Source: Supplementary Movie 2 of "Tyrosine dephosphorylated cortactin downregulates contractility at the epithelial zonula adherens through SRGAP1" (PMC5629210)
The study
The authors grow human Caco-2 epithelial cells as confluent sheets and test how the scaffold protein cortactin, the Rho GTPase activating protein SRGAP1 and hepatocyte growth factor (HGF) affect tension at cell-cell junctions and cell movement.

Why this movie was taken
It is a scratch-wound assay, in which a cell sheet faces a cell-free space. Three conditions are stacked: top, control (Ctrl); middle, HGF; bottom, SRGAP1 KD + HGF, in which SRGAP1 was depleted with siRNA (50 nM) 48 h before HGF treatment (50 ng/ml; the legend gives 16 h). Cells were imaged in medium with 2% serum, with or without HGF. Blue is NucBlue, marking nuclei; the grey image appears to be transmitted light (not stated). In the first frame the sheet is on the left and the open space on the right. Movie length 15 h, 300 frames, so about 3 min per frame if evenly spaced; no clock is printed. Scale bar 100 µm.

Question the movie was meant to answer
How does the edge of the cell sheet behave over time in each of the three conditions, and does it differ between them?

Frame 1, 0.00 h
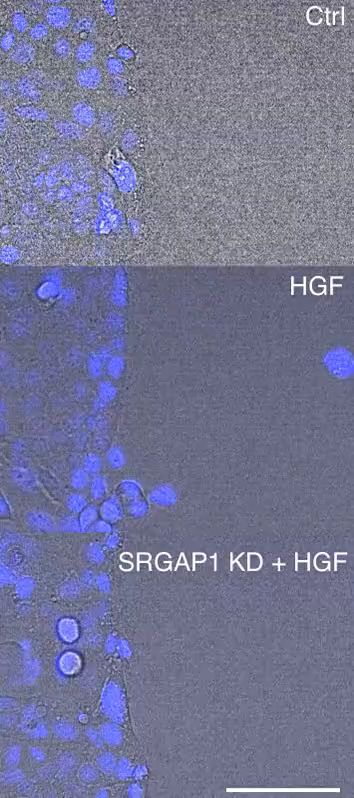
Caco-2 cells form a cohesive epithelium in which E-cadherin junctions couple neighbours and actomyosin beneath them, driven by RhoA, holds them under tension. A scratch gives the cells at the margin a free side. In other epithelia these cells respond by extending Rac- and Arp2/3-driven lamellipodia and gripping the substrate, while followers are pulled along through their junctions. HGF, acting through the Met receptor, generally promotes migration and can loosen junctions until cells scatter. SRGAP1 inactivates Rho-family GTPases, so its depletion tests whether HGF needs this brake, perhaps on junctional contractility, to mobilise the sheet.

At this point all three sheets have a fairly straight free margin at a comparable position, with NucBlue-labelled nuclei packed up to it and no broad lamellipodia resolvable, so the advance has barely begun. The HGF sheet already has a small cluster of cells bulging from its edge, and one nucleus lies isolated in the gap. These could be early dispersal, but cells dislodged by scratching are equally plausible. In the knockdown sheet, two rounded, refractile cells sit behind the margin, either mitotic or poorly attached; NucBlue does not show condensed chromosomes clearly enough to decide. With one field per condition, these starting differences matter when judging later advance.

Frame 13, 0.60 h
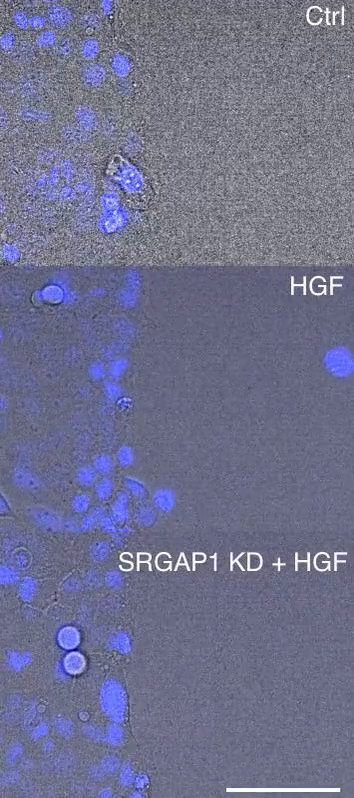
In all three sheets the margin is just starting to move, with edge cells gaining ground before most followers respond. Over 36 min, several marginal nuclei shift toward the gap by roughly 5-10 µm, in HGF at the upper edge and above the cluster, and less in control. The isolated nucleus in the HGF gap stays still, so the HGF shift is not stage drift. That also weakens the early-dispersal reading of that cell.

The clearest change is in the HGF cluster, whose rounded, sharply outlined cells steadily lose contrast and flatten while the foremost nucleus hardly moves. They are probably spreading as integrin adhesions form and actin pushes the membrane outward, consistent with recovery from scratching. A control edge cell also shows a faint thin fringe ahead of its nucleus, probably a lamellipodium.

In the knockdown, the margin creeps forward unevenly. Its two rounded cells come into contact but neither spreads nor visibly divides, leaving mitosis or poor attachment open. No difference between conditions is convincing yet.

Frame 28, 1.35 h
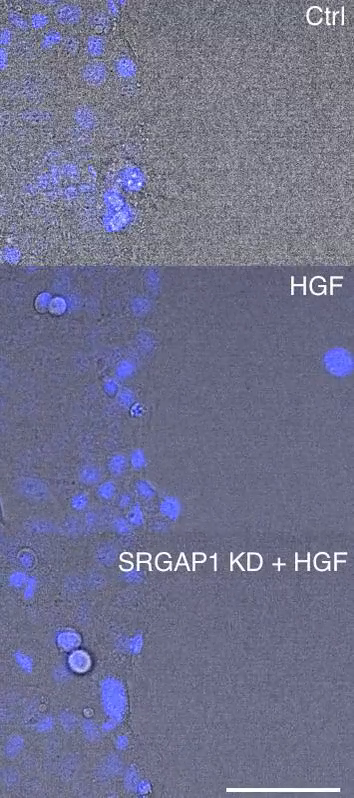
The free margin now advances more clearly in the two HGF-treated sheets than in control. Over 45 min, several upper-edge HGF nuclei gain about 15-20 µm, while tracked control edge nuclei gain about 5 µm or less. The isolated cell in the HGF gap again stays put. Some HGF nuclei deeper in the cluster hardly move, so the front is probably stretching the sheet by crawling and spreading, with Met signalling plausibly boosting actin protrusion. The cells advance without visible scattering.

SRGAP1-depleted cells respond patchily: some marginal nuclei move about 13-17 µm, but the large edge nucleus stays in place. Depletion has therefore not abolished the early response, although one field cannot show whether it weakens it.

Flattening is not HGF-specific, since the control's refractile edge cell also loses its sharp outline with little nuclear advance. In the knockdown, one of the paired round cells becomes less refractile and irregular, without visible division, hinting at reattachment.

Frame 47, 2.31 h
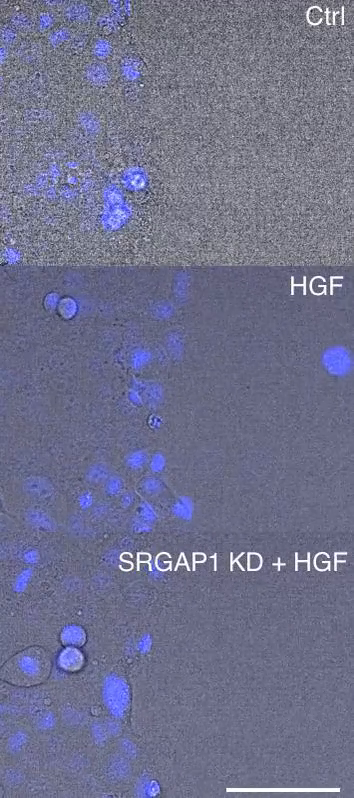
The HGF sheet is now clearly outpacing control, and most of the knockdown edge, in these fields. Its upper-edge nuclei gain about 20-27 µm in 58 min, whereas tracked control edge nuclei gain about 3-5 µm. Deeper HGF nuclei near the cluster move about 5-8 µm, so the front still pulls ahead of its followers. Edge cells move steadily and stay together, consistent with Met-driven protrusion while junctions still transmit pull. The cluster's foremost nucleus gains only about 11 µm as cells beside it catch up.

At the HGF margin, a small round cell with fragmented NucBlue signal, probably apoptotic, travels about 16 µm with the front, perhaps carried passively.

SRGAP1-depleted cells remain patchy. The uppermost edge nucleus gains about 19 µm, nearly as fast as the HGF edge, while two others gain about 7-8 µm and the large one only 2-3 µm. Depletion has thus not slowed every edge cell, although most of this edge responds more weakly. The paired cells pivot but stay round, and the irregular one becomes smooth again, weakening my reattachment reading. Nearby, a teardrop-shaped cell outline sharpens within the sheet, perhaps from partial rounding or local lifting.

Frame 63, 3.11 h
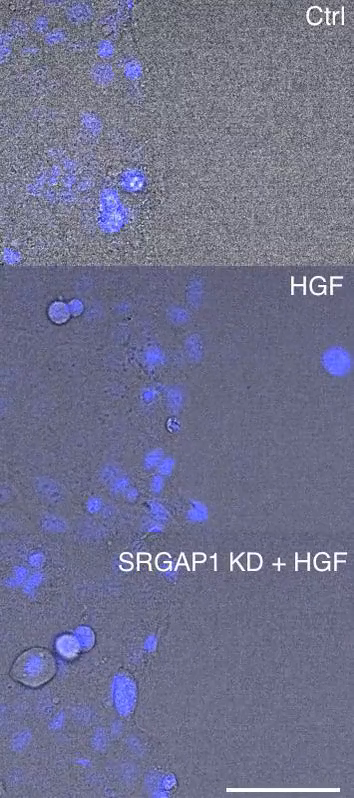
The HGF sheet keeps advancing as a connected front, while control has nearly stalled. Over 48 min, upper-edge HGF nuclei gain about 12-20 µm and the clearest control edge nuclei no more than about 2 µm. Deeper HGF nuclei move about 8 µm, so followers still lag but share the movement, consistent with pull transmitted through junctions that Met signalling has not dissolved. The cluster's foremost nucleus advances about 12 µm.

SRGAP1-depleted edge nuclei gain about 5-13 µm, an intermediate response on average, but the uppermost again moves as fast as the HGF edge, at about 13 µm. The large one now moves about 7 µm, so its earlier lag was not fixed.

Behind the knockdown margin, a cell divides: its compact, bar-like chromatin separates into two masses by 2.56 h, then these broaden as daughter nuclei probably re-form. Depletion therefore does not prevent chromosome segregation here. The nearby teardrop cell contracts and sharpens, supporting progressive rounding; mitotic entry or detachment could explain it. The refractile pair only pivots, without dividing.

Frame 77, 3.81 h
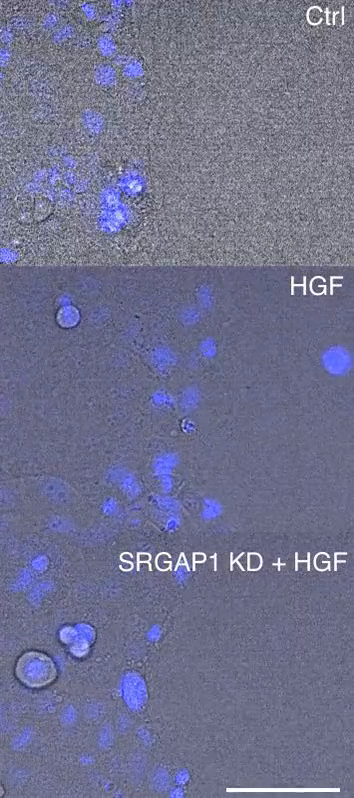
The HGF sheet keeps advancing as a linked front: its upper-edge nuclei gain about 9-13 µm in 42 min and deeper nuclei near the cluster about 6-13 µm, so followers are catching up, as expected if junctions still transmit pull. Control edge nuclei remain essentially stalled. SRGAP1-depleted nuclei gain about 3-12 µm, including about 9 µm for the large one and about 10 µm for the uppermost, so the gap to HGF has narrowed, and a lasting defect is not yet established.

In the knockdown, one of the refractile pair abruptly notches and splits by 3.21 h into two bodies, both NucBlue-positive. The lower one blebs vigorously for about 10 min, then both are smooth and of similar size by 3.5 h. Two equal products and brief blebbing fit delayed cytokinesis somewhat better than apoptotic fragmentation, although no chromosome separation is resolved. Its partner stays whole. The teardrop cell is now nearly spherical around a central chromatin mass, which favours mitotic rounding by cortical actomyosin, though detachment remains possible.

One HGF edge nucleus becomes compact and brighter at 3.81 h, perhaps chromatin condensing before mitosis or death.

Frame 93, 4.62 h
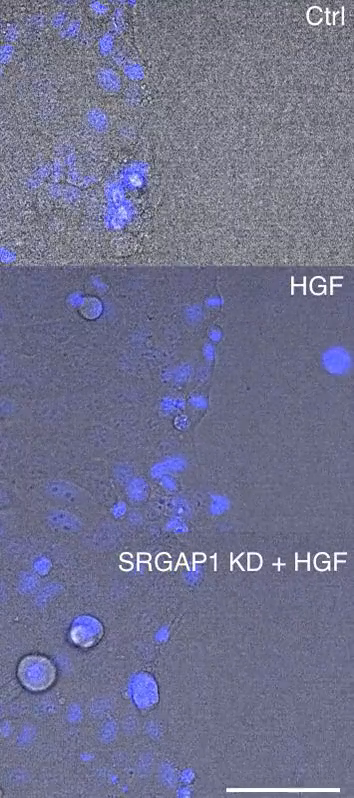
In the HGF sheet, an edge cell divides while the front keeps moving. Its compact chromatin becomes bar-like by 3.96 h and resolves into two similar, smooth masses by 4.21 h, favouring mitosis over death as the cause of the earlier compaction. The daughters align roughly along the margin, and by 4.62 h the chromatin of the edge cell above them is also compact and bar-like, so a second mitosis is probably under way. Below them the free edge is now a smooth arc linking several cells, perhaps a lamella under tension or an actomyosin cable. The fragmented-NucBlue cell slips back about 5 µm as the edge passes it, so it is probably only loosely coupled to the front.

Tracked HGF edge nuclei gain about 7 µm, SRGAP1-depleted ones about 4-11 µm, and control nuclei at most 3 µm. The knockdown therefore matches HGF over this interval, further weakening the case for a lasting defect.

In the knockdown, the two bodies from the split cell and its partner gather into one rounded outline by 4.21 h; compaction or overlap could explain this, leaving their fate open. The former teardrop cell remains spherical and undivided.

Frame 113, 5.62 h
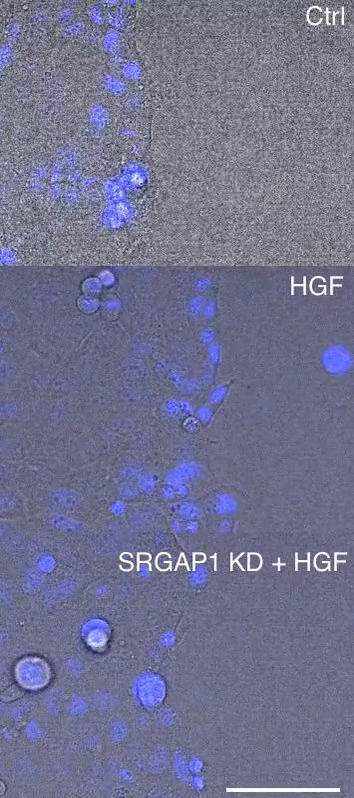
HGF-treated cells now divide repeatedly at the margin while the front's advance slows and becomes local. The uppermost edge cell's bar-like chromatin separates into two masses by 4.82 h. Along the smooth arc below, another edge nucleus compacts by about 5.12 h and is two separate masses by 5.27 h. Its daughters lie obliquely along the margin, and by 5.62 h a pointed protrusion extends into the gap beside the leading one, probably as the cell respreads after mitosis. Between these divisions the free edge barely advances: of the earlier daughter pair, one nucleus gains about 4 µm while the other slips back about 7 µm, suggesting rearrangement within a connected margin. The fragmented-NucBlue cell moves forward about 9 µm, so my loose-coupling reading was premature.

SRGAP1-depleted edge nuclei gain about 5-6 µm, and a lower group about 8-11 µm, so their advance remains comparable to HGF over this interval. Control gains at most about 5 µm.

In the knockdown, the former teardrop cell has stayed spherical and undivided since 3.81 h, making normal mitosis less likely than mitotic delay or detachment.

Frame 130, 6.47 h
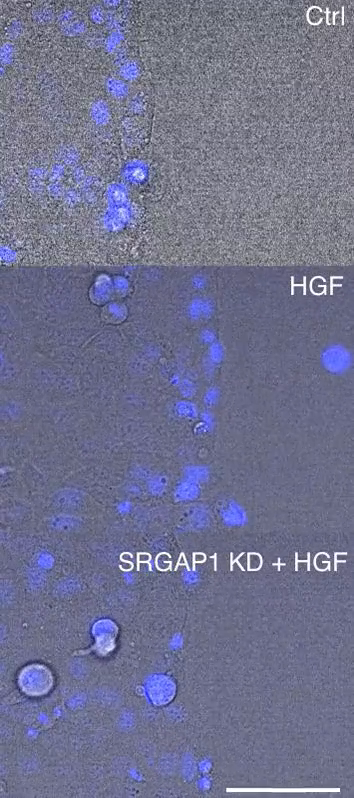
The HGF front is now advancing unevenly. Nuclei in the lower cluster gain about 8-10 µm and deeper ones about 4-9 µm, while the upper edge stalls, with nuclei level or slipping back up to about 7 µm. There the pointed protrusion beside the recently divided cells disappears and the margin straightens. It was therefore transient, and junctional tension or a contractile cable may now be outweighing local protrusion.

SRGAP1-depleted cells keep pace with the active HGF region: most tracked edge nuclei, including the large one, gain about 6-9 µm, though the uppermost slips back about 7 µm. Control nuclei remain nearly stationary.

In the knockdown, the rounded complex travels about 8 µm with the sheet, then extends a thin tail away from the gap by 6.32 h, lengthening by 6.47 h. This could be renewed attachment, a stretched tether or blebbing during death. Farther back, another depleted cell divides: its chromatin is compact and elongated from about 5.8 h and separates into two masses by 6.32 h, so depletion still allows a mitosis completed in about half an hour. A third small, granular NucBlue-positive body beside them may be a dying nucleus. The spherical cell remains undivided.

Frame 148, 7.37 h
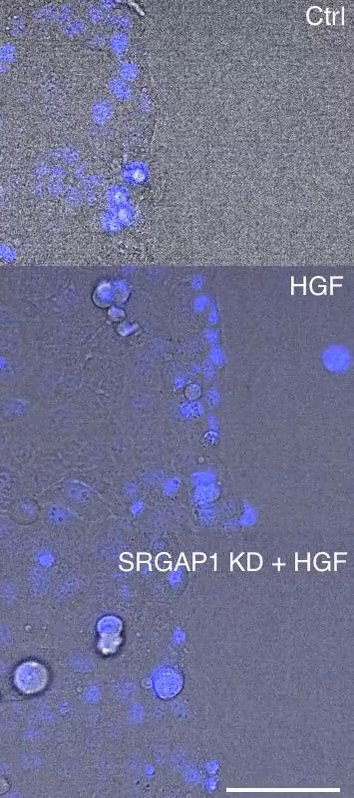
The HGF front now advances mainly where followers move with it. Lower-cluster edge nuclei gain about 10-13 µm, and deeper ones about 10-12 µm, so pull is probably being shared through intact junctions. The upper margin stays stalled, and control remains stationary.

SRGAP1-depleted cells are less uniform: the large nucleus and lower edge pair gain about 6 µm, another only about 2 µm, while the uppermost slips back about 13 µm, mostly after 6.92 h. A thin curved outline appears ahead of it, so its cell is probably spreading a lamella as the nucleus moves rearward, rather than retreating. The newly separated chromatin masses broaden and dim, as re-forming daughter nuclei would.

The rounded complex's tail retracts by 6.62 h, regrows in a new direction by 7.22 h and vanishes again, arguing against a fixed tether; blebbing or failed attachment fits better. The spherical cell drifts back about 4-5 µm as nearby nuclei move forward, favouring detachment. Far behind the HGF edge, a rounded cell in the refractile cluster divides: its central chromatin becomes two masses by 7.22 h, and two NucBlue-positive daughters with blebbing edges lie apart by 7.37 h.

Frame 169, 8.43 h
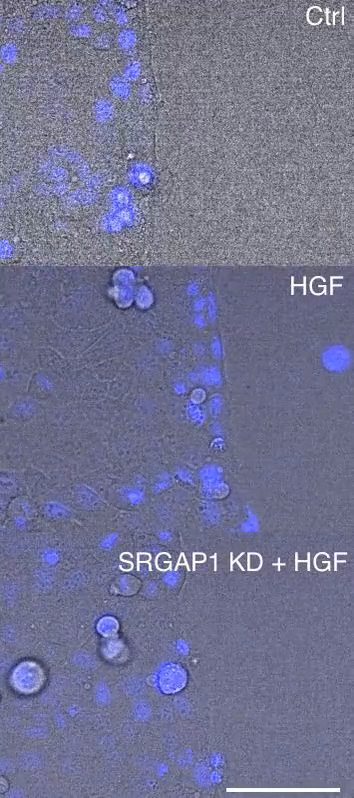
The HGF front is now creeping slowly as a taut, continuous margin. At the upper edge nuclei stay level or slip back slightly, while the smooth outline ahead of them gains roughly 5 µm, so thin lamella probably extends without pulling cell bodies along. Lower-cluster nuclei gain about 7 µm, but the foremost one only 2-3 µm. Behind the edge, thin curved ridges lengthen and change shape from about 7.5 h, perhaps overlapping or ruffling cell borders within a still-connected sheet, although a focus change could also reveal them.

In the knockdown, most front nuclei gain about 3-4 µm, the uppermost slips back another 4 µm and several followers gain about 6-11 µm, suggesting delayed catch-up. Control gains up to about 5-7 µm, so rates now nearly converge.

The new HGF daughters round up by 7.53 h and share one oval outline by 7.73 h, through overlap or a regressing furrow. Several cells now appear to be in mitosis. In the knockdown, two neighbours hold bar-like chromatin, one since about 7.5 h, and the first rounds into a teardrop. Far behind the HGF margin, two rounded cells also hold bar-like chromatin. The knockdown's paired bodies separate further.

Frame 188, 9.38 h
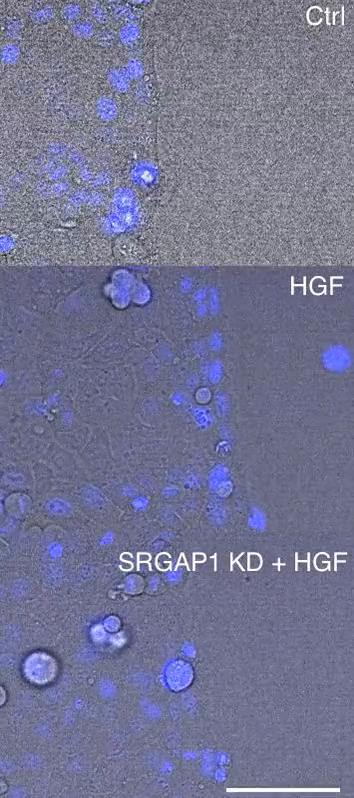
The HGF-treated sheets keep creeping as connected margins, at similar rates with or without SRGAP1. Nuclei in the lower HGF front gain about 5-7 µm while the upper edge barely moves. SRGAP1-depleted edge nuclei, including the large one, gain about 5-6 µm; control gains about 2-3 µm. So adhesion and traction seem to move cell bodies slowly in both HGF sheets, and this field still shows no lasting knockdown defect.

In the knockdown, the spherical cell moves forward about 11 µm, reversing its earlier backward drift; being loosely carried on the sheet fits better than directed crawling. The newer teardrop cell rounds while small bodies repeatedly bud at its rear, yet it and its neighbour keep compact, bar-like chromatin without separating it. This suggests blebbing in a prolonged metaphase rather than death. The refractile pair draws together as its lower member becomes lobed.

Far behind the HGF margin, a cell divides: its bar-like chromatin is still single at 9.18 h, separates into two masses by 9.28 h and lies well apart by 9.38 h, without a visible break in the sheet. An irregular refractile body appears beside it at 9.08 h and becomes small round bodies, perhaps debris or a blebbing neighbour.

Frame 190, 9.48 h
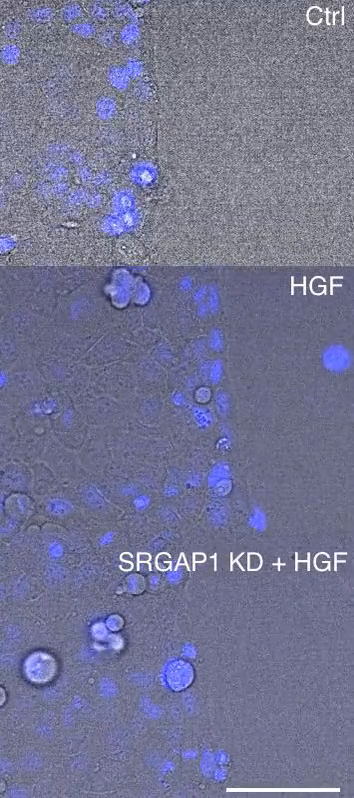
The sheet margins show no resolvable advance in any condition over these 6 min. At the recent 5-7 µm per hour, HGF-treated cells would gain only about half a micrometre, so this neither supports nor weakens a difference between conditions. Control edge cells also hold their positions.

The rounded cells change faster, as expected for cortical blebbing, in which actomyosin pressure pushes out membrane that has come off the cortex, and a new cortex then pulls it back. In the knockdown, the newer teardrop cell's cluster of rear buds shrinks to about one small bud while its chromatin stays bar-like. The lower member of the refractile pair becomes more deeply lobed beside its still-round partner, while the large spherical cell stays whole.

Far behind the HGF margin, the recently divided cell is completing mitosis: one daughter nucleus is already broad and faint by 9.48 h, as chromatin decondenses. The other daughter lies against an interphase nucleus, with the refractile bodies gathered around it; brief blebbing or overlying debris could explain these.

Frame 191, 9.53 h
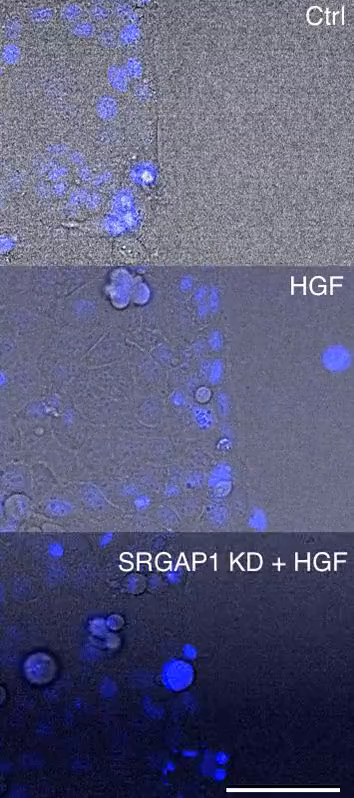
The sheets do not advance measurably in these 3 min: edge nuclei hold their places in control, HGF and knockdown alike, as expected when the HGF-treated fronts creep only 5-7 µm per hour. The large SRGAP1-depleted nucleus and the lower edge group look much brighter, but the whole knockdown field changes contrast at once while nuclear outlines and positions stay the same. That points to an illumination or display change, not to chromatin condensation or synchronous death.

Blebbing of the rounded knockdown cells probably continues. The newer teardrop cell's single rear bud gives way to a ragged group of small buds reaching about 5 µm farther back, so the shrinkage at 9.48 h was temporary, as when cortical actomyosin retracts one bleb and pressure drives out others. The refractile pair stays lobed and the spherical cell whole.

Far behind the HGF margin, the refractile bodies become irregular again beside the newly divided cell, but the neighbouring nuclei keep their places and do not fragment. This fits transient blebs or loose debris better than a dying nucleus.

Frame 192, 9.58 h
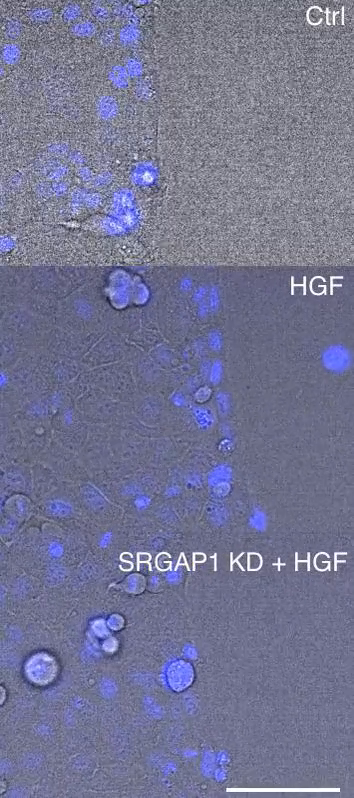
None of the three sheets advances measurably in these 3 min, as expected at their creeping pace. The knockdown field regains its usual contrast all at once, confirming that the NucBlue jump at 9.53 h was not biological.

Cortical remodelling continues in the loosely attached SRGAP1-depleted cells. The newer teardrop cell replaces its ragged rear buds with one tapered tail ending in a small knob, either a retracting adhesion tether or merged blebs. Its chromatin is still a bar across the rounded body, about 2 h after this was first clear, so its metaphase is probably delayed. The lobed member of the refractile pair now shows a smooth, round body, consistent with its cortex pulling blebs back in.

What I called the large nucleus shows a sharp refractile rim around grainy NucBlue signal, about 25 µm across. It may be a whole rounded cell, making it a poor gauge of edge crawling.

In control, a cell behind the lower margin shows a clearer tapered outline trailing away from the gap, perhaps early rounding, though focus could contribute. The refractile bodies far behind the HGF margin fade from view, leaving intact nuclei, so they were probably transient blebs or debris.

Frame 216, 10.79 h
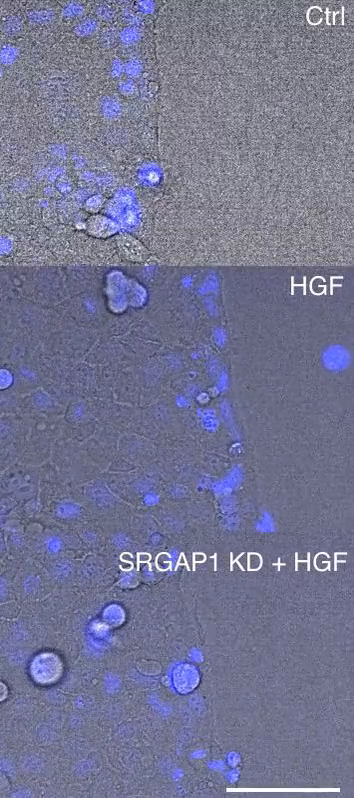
The HGF-treated sheets keep creeping forward with intact margins, with or without SRGAP1. Over 1.2 h, HGF edge nuclei gain about 5-7 µm and several deeper ones about 7-8 µm, so leaders and followers now move together, as expected if junctions transmit pull. In the knockdown, the large cell gains about 6 µm and the lower edge group about 10 µm, while a thin curved border, probably a flat lamella, lies ahead of the nuclei. Control gains about 2-5 µm.

The newer knockdown teardrop cell keeps bar-like chromatin until about 10.3 h, roughly 3 h in all. It then puts out fine projections as the bar becomes irregular, without visibly separating. Prolonged mitosis fits, perhaps ending without division. In the neighbouring refractile pair, one rounded body enlarges as another shrinks, perhaps through cytoplasm flowing between connected lobes.

HGF alone also shows delay: far behind its margin, a rounded cell holds a chromatin bar until 10.59 h, also about 3 h, then becomes two bodies by 10.79 h.

In control, a cell near the margin divides faster: its chromatin is compact at 9.73 h and lies in two adjoining rounded daughters by 10.38 h, which flatten by 10.59 h. The tapered cell rounds up.

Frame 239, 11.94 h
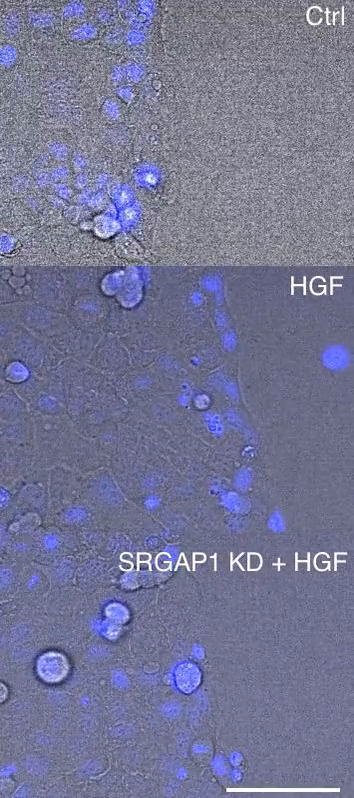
The HGF sheet regains speed at its margin and pulls ahead of the knockdown again. Over 1.15 h, HGF edge nuclei gain about 8-12 µm, including ones in the upper stretch that had stalled, while followers range from almost none to about 8 µm. The front still moves as a linked sheet, plausibly because protrusion and traction again outpace the restraint I attributed to edge tension.

SRGAP1-depleted edge nuclei gain only about 1-4 µm, yet some followers move about 5-10 µm. The sheet behind is probably compacting or catching up rather than losing motility, so this late lag weakens the equality I reported at 9.38 h without establishing a lasting defect. Control edge nuclei barely move.

Mitosis continues behind both HGF-treated edges. A deep HGF cell, its chromatin compact since about 9.6 h, separates it into two masses by 11.64 h. In the knockdown, another cell's chromatin condenses into a bar by 11.29 h and is still unsplit at 11.94 h.

The tapered control cell rounds fully by 11.19 h but keeps a narrow rear process, perhaps a retraction fibre or bleb; it does not divide. In HGF, two small round bodies behind the edge separate, then appear as one by 11.94 h, through overlap or fusion. The lobed HGF cluster pivots without spreading.

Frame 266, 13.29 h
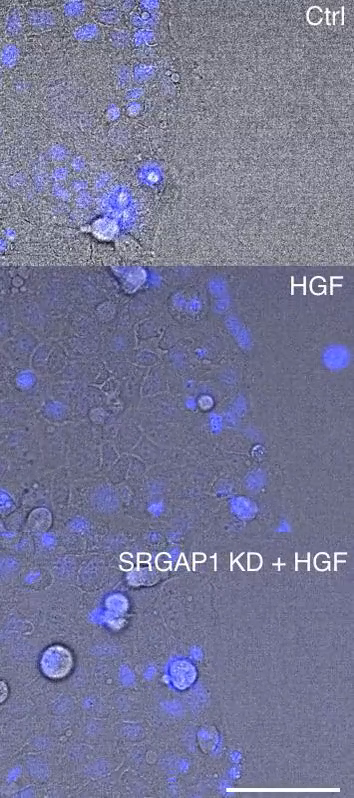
The HGF sheet still leads and moves as a linked front: upper-edge nuclei gain about 6-12 µm in 1.35 h and lower-cluster nuclei about 6-12 µm, while the isolated nucleus stays put. Traction therefore still exceeds edge restraint. SRGAP1-depleted edge cells make no clear headway: the lower pair holds its place and the large rounded cell slips back about 4-5 µm. This second lagging interval strengthens the case for a weaker late response, in one field. Control gains about 3-6 µm.

Control cells keep dividing: behind the margin, a compact cell elongates into a box-like outline by 13.04 h and becomes two rounded, NucBlue-positive bodies by 13.29 h, probably daughters. In the knockdown, by contrast, the cell with bar-like chromatin rounds further but has not separated it 2 h after condensing, another prolonged metaphase. Behind the upper HGF edge, two clumps of chromatin persist within one rounding outline from about 12.64 h without visible cleavage; a stalled mitosis, a binucleate cell or overlap could explain this. Deeper, a refractile HGF cell loses its rim, probably respreading, and cell borders sharpen into a connected network.

